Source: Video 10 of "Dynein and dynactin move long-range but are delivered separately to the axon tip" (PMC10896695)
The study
The authors tag dynein, its cofactor dynactin and the regulators LIS1 and NDEL1 at their own genes in human stem cells, turn these into cortical-type neurons (iNeurons) with inducible NGN2, grow them in microfluidic devices that separate axons from cell bodies, and film how the proteins move along axons.

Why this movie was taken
It is an example of the image processing used for the two-colour recordings. The neurons, 21-23 days after induction, carry SNAP-tagged DCTN4, a dynactin subunit, labelled with 1 µM SiR-SNAP (far red). In the dual-imaging protocol the dye goes on the cell-body side and the axonal compartment is filmed with inclined (HILO-type) illumination. Top: original video. Bottom: the same video after Noise2Void, a neural-network denoiser. Signal appears dark on a lighter background. Imaged at 4 frames per second, played at 20. Scale bar 20 µm. No clock is printed, and which end faces the cell bodies is not marked.

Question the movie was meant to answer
How do the labelled dynactin spots appear and behave over time, and how do the original and denoised versions compare?

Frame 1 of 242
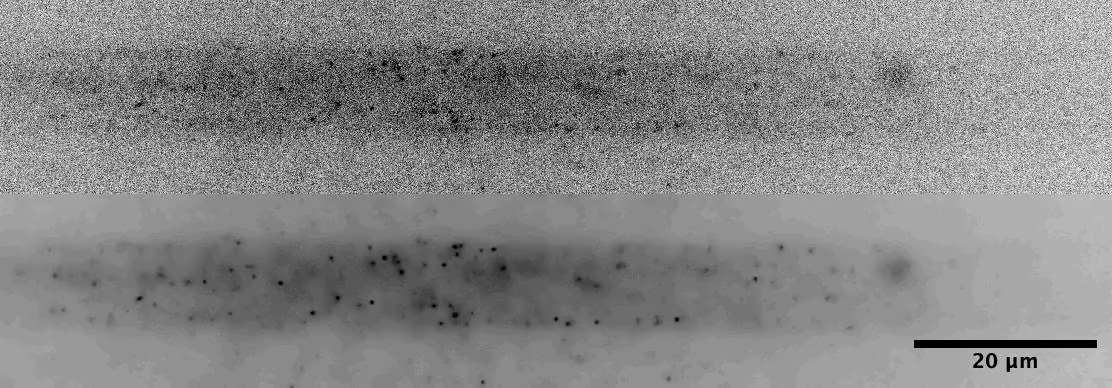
Axons of human cortical-type neurons are carrying dynactin, the large cofactor that helps dynein bind cargo and walk processively toward microtubule minus ends. Axonal microtubules are known to point their plus ends outward, so active dynein-dynactin runs toward the cell body, while kinesins take material outward, including dynein and dynactin themselves. DCTN4 sits in dynactin's pointed-end complex, at one copy per dynactin, so a faint spot could be a single complex and a darker one several sharing a cargo. The SiR dye reports DCTN4 only; it does not show whether dynein is attached or active.

At the start, dynactin appears as dozens of discrete spots of unequal intensity, over a diffuse haze in a band about 10 µm wide. That is much wider than one axon, so the band is probably a microchannel holding several axons. The haze may combine freely diffusing dynactin, out-of-focus complexes and unbound dye. The broad, soft patch near one end is too large for a single complex, and may be an out-of-focus swelling or aggregate.

The strongest spots appear in both versions, whereas many weaker ones stand out only after denoising and need persistence across frames to be trusted. The coming frames should separate transported, paused and diffusing dynactin; one frame cannot.

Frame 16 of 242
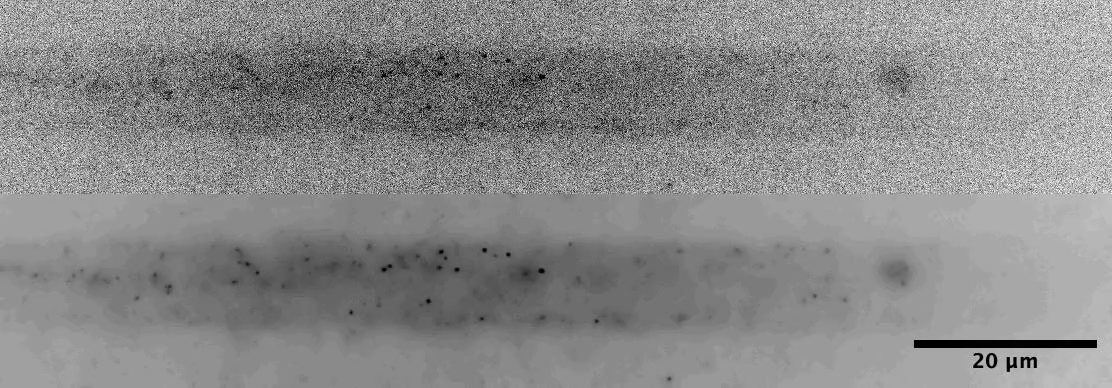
Dynactin is already being transported right across the band, and in one direction. A strong DCTN4 spot in the mid-axon region advances roughly 4 µm over 3.75 s toward the end with the soft patch, after little or no movement at first. At least seven others, from one edge of the band to the other, cover about 5-8 µm the same way. Their speeds, about 1.3-2.1 µm/s, and steady courses are hard to explain by diffusion, so motors are probably carrying them along microtubules. Because the strong spot outshines most others, it may be several dynactins on one vesicle, or separate complexes lying together. The speeds fit active dynein but also fast kinesins, so with the axons unoriented, retrograde and anterograde transport remain open.

Other dynactin stays put: a spot along one edge of the band persists in place, consistent with a paused or tethered complex, and the soft patch holds still too. A fixed spot outside the band is probably stuck dye. Several strong spots disappear, through bleaching, loss of focus or movement. The strong moving spot is visible in the original too, so denoising did not invent it; many of the faintest spots still cannot be matched from frame to frame.

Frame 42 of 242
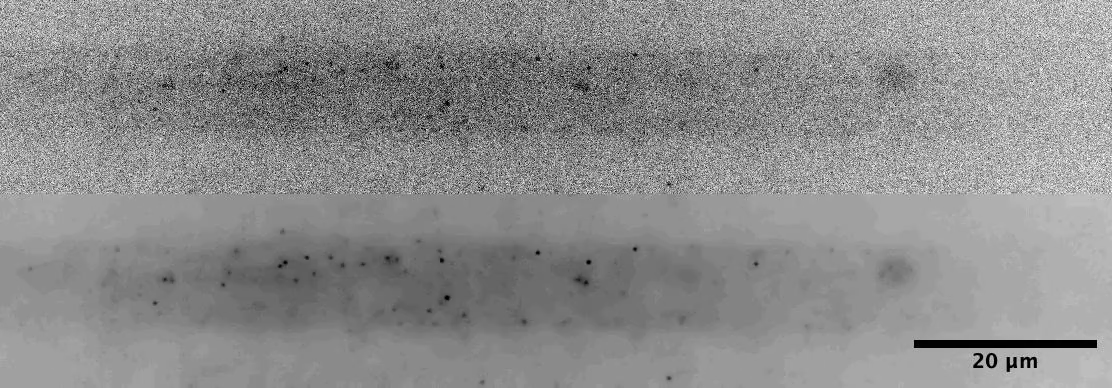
Dynactin cargoes are now running past a complex that stays put. Near one edge of the band, a DCTN4 spot travels about 6-7 µm in the last 4.25 s, at close to 1.6 µm/s, toward the end with the soft patch. Such a steady course again implies a motor, though not which one.

The strong mid-axon spot resolves into two after about 1.5 s, and both continue toward the patch. The leader covers about 5 µm in 3.5 s (1.4 µm/s) before fading; the follower covers almost 4 µm in 4 s (1.0 µm/s), then slows. The single strong spot was therefore probably at least two separately carried cargoes that had overlapped. They pass a fainter spot that was in place before they arrived and remains after them, so the crowding here is runners overtaking a held complex rather than one stalled cargo.

Not every movement is forward. Farther from the patch, one spot runs almost 2 µm the opposite way in 1.5 s, in both versions, until it meets a forward-moving spot and their identities blur. Opposing motors on one cargo could do this.

Another spot stays fixed for the last 2 s. A fixed spot outside the band is probably adsorbed dye; it shows in both versions, so denoising preserves non-axonal signal too.

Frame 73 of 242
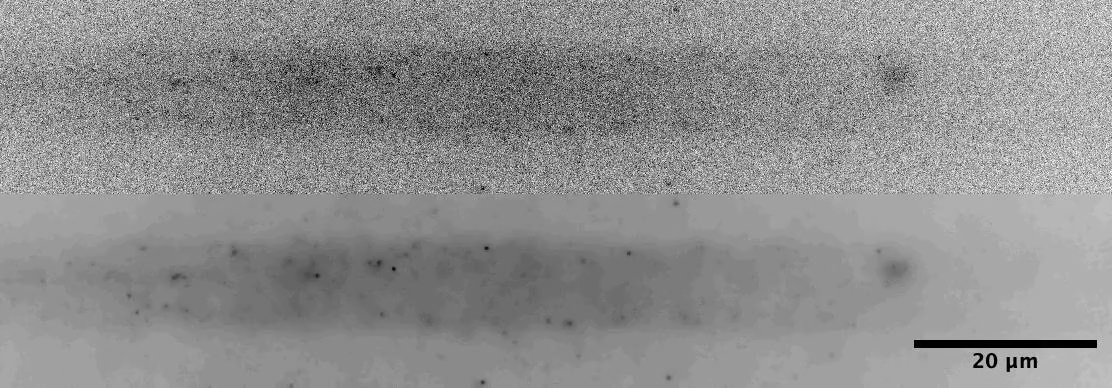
Dynactin is now being carried over long distances, mostly one way, but a few cargoes briefly back up. A DCTN4 spot near one edge of the band barely moves for about the first second, then runs roughly 9-10 µm toward the end with the soft patch at about 1.5 µm/s. At least two others take similar courses: one from the mid-axon covers about 9 µm or more, though it dims briefly, and one nearer the patch covers about 6 µm in under 4 s. The shared direction suggests one motor type dominates these runs. Dye added on the cell-body side would make outward, kinesin-driven delivery plausible, but returning dynein remains possible.

Opposite movement is short and rare. Near the edge, one spot shifts about 2 µm backward in under 2 s, and another, deeper in the band, about 2 µm in almost 3 s. A third backs up about 1 µm and then, if it is the same spot after a dim second, sets off toward the patch. Such reversals suggest that opposing motors can briefly win, or that cargo slips while weakly attached.

A spot near the opposite edge stays within about 1 µm for 4 s, probably paused or tethered. The edge runner is faint but visible in the original, so denoising did not create it.

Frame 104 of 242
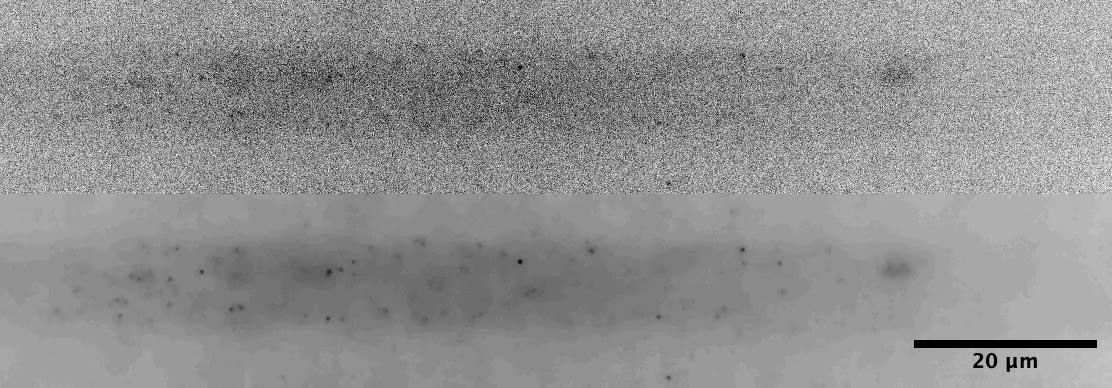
Dynactin is being carried processively, with two cargoes running almost the whole interval toward the end with the soft patch. A strong mid-axon DCTN4 spot covers about 14 µm in 7.75 s (about 1.8 µm/s), and another near the edge covers about 12-13 µm (about 1.6 µm/s), with a hint of slowing at the end. Neither visibly stalls or reverses here, and both were already running. The edge cargo traces back to the first seconds, about 37 µm in 26 s with one short pause, and the mid-axon one has come about 28 µm in 15 s. Runs this long suggest that motors stay engaged or that several on one cargo take turns. The mid-axon spot dims partway yet stays on course, so dimming need not mean dynactin has left its cargo.

Another strong spot, nearer the opposite end, holds its position for over a second; its neighbours are too crowded to say whether it resumes. I follow no clear opposite run in this interval, but the motor remains unidentified.

Outside the band, one fixed spot vanishes and returns in place, probably dye blinking, so disappearance alone is weak evidence of departure. Both runners are recognisable in the original, more clearly after denoising.

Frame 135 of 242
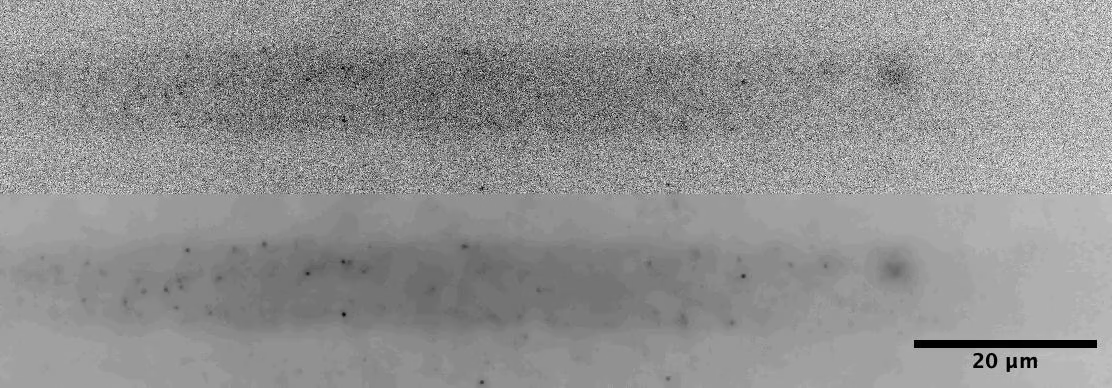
Dynactin is still being transported toward the end with the soft patch, and the population in view is turning over. A DCTN4 spot near one edge of the band covers about 8 µm in 5.25 s, near 1.5 µm/s. The strong mid-axon runner keeps its course for another 6 µm in 3.5 s (about 1.7 µm/s), then fades and can no longer be followed with confidence. Bleaching, loss of focus or departure from its cargo could explain that. Behind it, in the part of the band farther from the patch, fresh runners take similar courses, some covering 6-8 µm at about 1.3-2 µm/s. The similar speeds suggest a shared transport mode, but not which motor.

The soft patch stays in place, so stage drift cannot explain these runs. A strong spot now sits as far along the band as one did 7.75 s earlier, but almost 3 µm to the side, so it is probably a different dynactin-bearing cargo rather than a paused one. I see no clear opposite run in this interval.

Outside the band, a spot stays fixed for over 5 s in both versions, flickering but not travelling; it is probably adsorbed dye and gives a useful contrast with axonal movement.

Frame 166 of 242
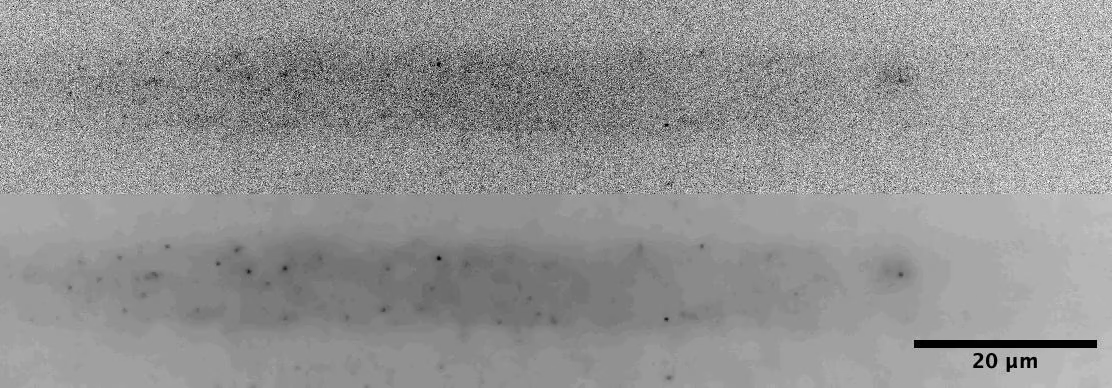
Dynactin is again being carried in steady runs along separate paths across the band, nearly all one way. Along one edge, a DCTN4 spot covers about 10-11 µm in 6.5 s (about 1.6 µm/s) toward the end with the soft patch. A second spot, well inside the band, covers about 9 µm in 5.25 s at a similar speed, fading near the end but apparently keeping its course. Because such paths lie several micrometres apart, the shared direction is probably common to several axons or microtubule tracks rather than one track's behaviour. Its motor remains unidentified.

One spot clearly goes against the traffic. Near the first runner's edge but well behind it, it moves about 3 µm away from the patch in 2 s (about 1.5 µm/s), while one neighbour runs forward and another stays put. It shows in both versions. Its pace suggests a motor rather than drift, so both directions of transport operate here, very unequally.

In the last 1.25 s or so, a compact spot appears over the soft patch and shifts about 1 µm onward, in both versions. The patch may therefore lie above or below a usable track, or contain one; one short shift cannot show delivery or departure.

One presumed stuck spot outside the band fades in and out without travelling, while another stays fixed, so the runs are not drift.

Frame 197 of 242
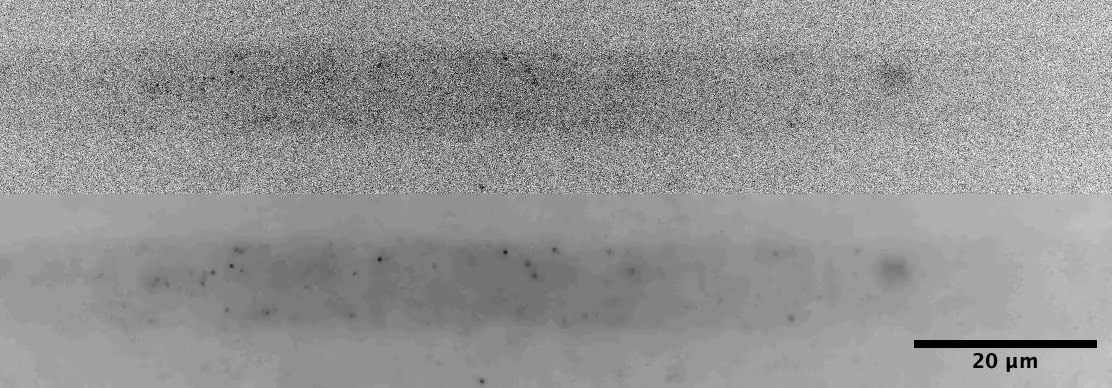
Dynactin-bearing cargoes are still travelling mostly one way, but their speeds now differ. Along one edge of the band, a DCTN4 spot covers almost 14 µm in 7.75 s (about 1.8 µm/s) toward the end with the soft patch, without an obvious stall. A strong spot near the other edge covers only about 7 µm, averaging 0.9 µm/s. It starts slowly while dim, reaches about 1.4 µm/s, then continues unevenly. Brief pauses, drag, or changes in how many motors are engaged could explain this, and it weakens my suggestion that similar speeds reflect one transport mode. A third spot behind it covers about 10 µm over the whole interval, near 1.3 µm/s.

The compact spot over the patch moves a little farther on and is lost early while the patch remains, so whether its dynactin moved on or bleached is unknown. The spot that was running away from the patch cannot be followed confidently among its neighbours. Outside the band, a stuck spot holds its position for 6.5 s and then dims out for the moment, probably blinking. Both strong runners near the two edges are traceable in the original, though the faster is faint there by the end. I follow no new clear opposite run.

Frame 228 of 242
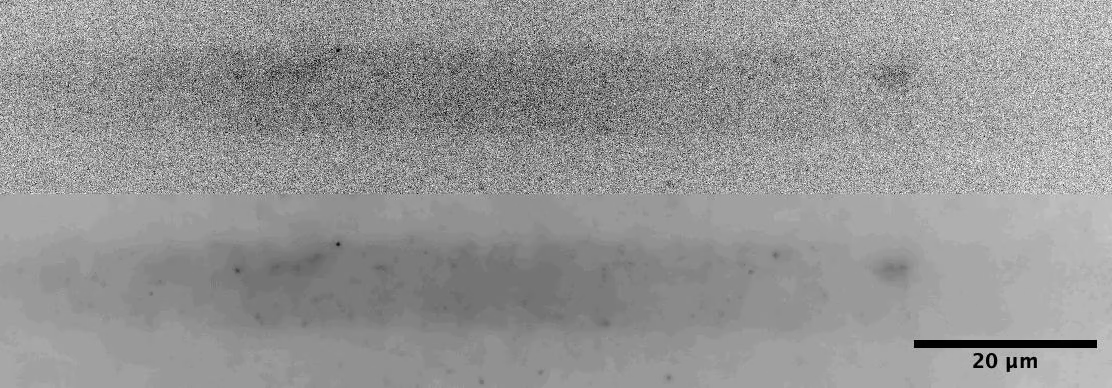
Dynactin is still being carried one way, with running and stalled complexes close together. Near one edge of the band, a strong DCTN4 spot covers about 8 µm in 6.5 s toward the end with the soft patch. It averages 1.2 µm/s but varies, from about 1.9 to 1.0 µm/s, then holds for almost a second before moving on, without a clear reversal. Another ahead of it covers about 4 µm in 2.5 s (about 1.5 µm/s) before I lose it. Changing motor engagement or local drag could explain the uneven pace.

The strong runner passes a second spot, 1-2 µm to its side, that makes no forward progress for about 2 s. Stalling therefore seems local to one cargo or track, although the two may occupy different axons. A spot on the edge behind also holds still, brightening and then dimming in place.

The current frame shows far fewer spots, the strong runner among the missing after dimming over the last second. One frame cannot distinguish loss of focus, bleaching or release. Stuck signal outside the band remains fixed, and I follow no clear opposite run.

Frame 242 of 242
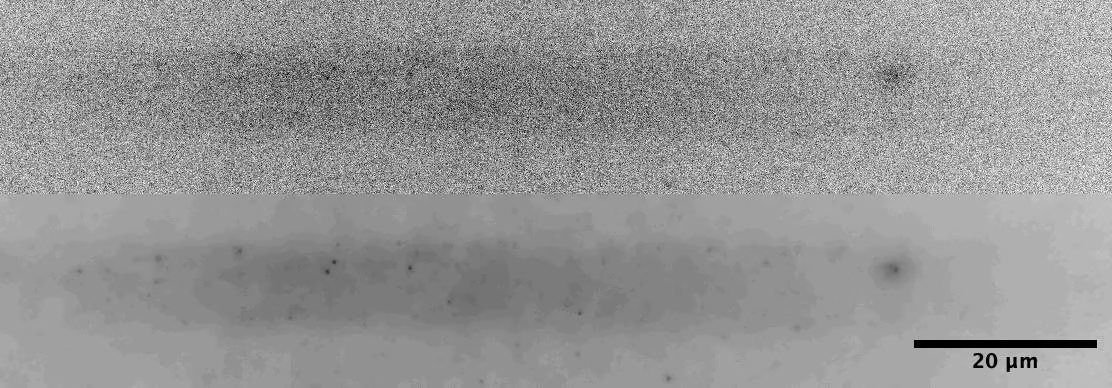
Dynactin transport continues one way to the end, with moving cargoes passing close to a held complex. Two DCTN4 spots about 1 µm apart across the band run toward the soft patch. Over the final 1.25 s, the trailing one covers about 2.5 µm (2 µm/s) and the leading one about 1.9 µm (1.5 µm/s), so the gap narrows. That suggests separate cargoes rather than one, perhaps on neighbouring microtubules or axons.

About 2 µm to their side, an edge spot is absent at times but returns at the same place over 3.5 s. It is probably one held complex whose dye blinks, so some earlier losses need not have been release. Another edge spot nearer the patch also holds for about 3 s. A sharper point appears at the patch's centre in the last frame, too briefly to separate focus from a dynactin cluster.

The stronger runner is visible in the original too; denoising mainly makes faint spots followable. Across the movie, opposite movement was limited to a few backward runs of about 1-3 µm. Without axon orientation, the label cannot say whether the dominant traffic is dynein-driven return or kinesin-driven delivery.

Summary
Axonal motors carry dynactin along microtubules, either as part of a dynein transport complex or as kinesin cargo. DCTN4 spots report dynactin in either role, over a haze that probably mixes diffuse complexes, out-of-focus signal and free dye. At 0 s, dozens of spots lie in a band probably holding several axons. By 3.75 s at least eight are running toward the soft-patch end. By 10.25 s the strongest has resolved into two cargoes that run past a held complex. Several dynactin-bearing cargoes keep going far longer than any one interval: one covers almost 40 µm between 0 and 27 s with one short pause, another at least 30 µm by 29 s, and two later ones almost 30 µm each. Typical speeds stay near 1.5-1.8 µm/s throughout, although some cargoes at 41-57 s average only 0.9-1.2 µm/s, with brief holds. At 59-60 s two spots run close together at 1.5-2 µm/s. Traffic is overwhelmingly one way, but a few spots back up by 1-3 µm, mainly at 9-18 s and 39-42 s. Far fewer spots remain by the end, through bleaching, focus loss or departure. The motor is unidentified.

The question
Answered partly. Labelled dynactin appears as discrete spots of unequal intensity. Most traceable spots run steadily one way, some run unevenly, some hold still, a few briefly reverse, and many fade, return or disappear. Frames 73-104 show the long runs best, frames 42 and 228 the held complexes and pauses, frames 158-166 the clearest opposite run, and frames 1 and 242 the decline in spots. The original and denoised versions agree on strong spots, whether running, reversing or stationary, including stuck signal outside the band (frames 1, 42 and 135). Denoising reveals many weak spots and makes paths easier to follow, most obviously in frame 242. It cannot be validated here for the faintest spots, and the movie does not establish single-molecule status, dynein attachment or direction relative to the cell body.

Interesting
1. Dynactin runs one way on paths several micrometres apart. This could mean outward, kinesin-driven delivery of dynactin labelled on the cell-body side, or dynein-driven return. Kinesin-1 is known to carry dynein outward in mouse axons, at about 1 µm/s (PMC4893161). In the same paper's movie of retrograde ACTR10, another dynactin subunit, most movement is at a similar 1.1-2 µm/s but toward the opposite side of the display, so speed does not decide it. The display direction would favour outward delivery only if both movies are oriented alike. I am confident of the bias among traceable spots, but not of its cause. Marking the cell-body end, labelling from each side in turn and imaging dynein alongside would test it.

2. Dynactin can hold still 1-2 µm from a runner, some runners change speed, and a few cargoes reverse for 1-3 µm. Opposing motors on one cargo, local tethering or obstacles could explain this. The reversals are seen in both versions; confidence in the cause is moderate, because neighbours may occupy different axons. Sparse labelling with cargo and microtubule markers would help.

3. Strong spots still appear late, mostly in the half of the band farther from the patch, although total spots fall. Transport may bring unbleached dynactin in from beyond the illuminated region, which then bleaches as it travels. Confidence is low to moderate, since blinking and uneven focus could mimic this. Bleaching the whole field and tracking which end refills first, with a fixed-sample bleaching control, would test it.

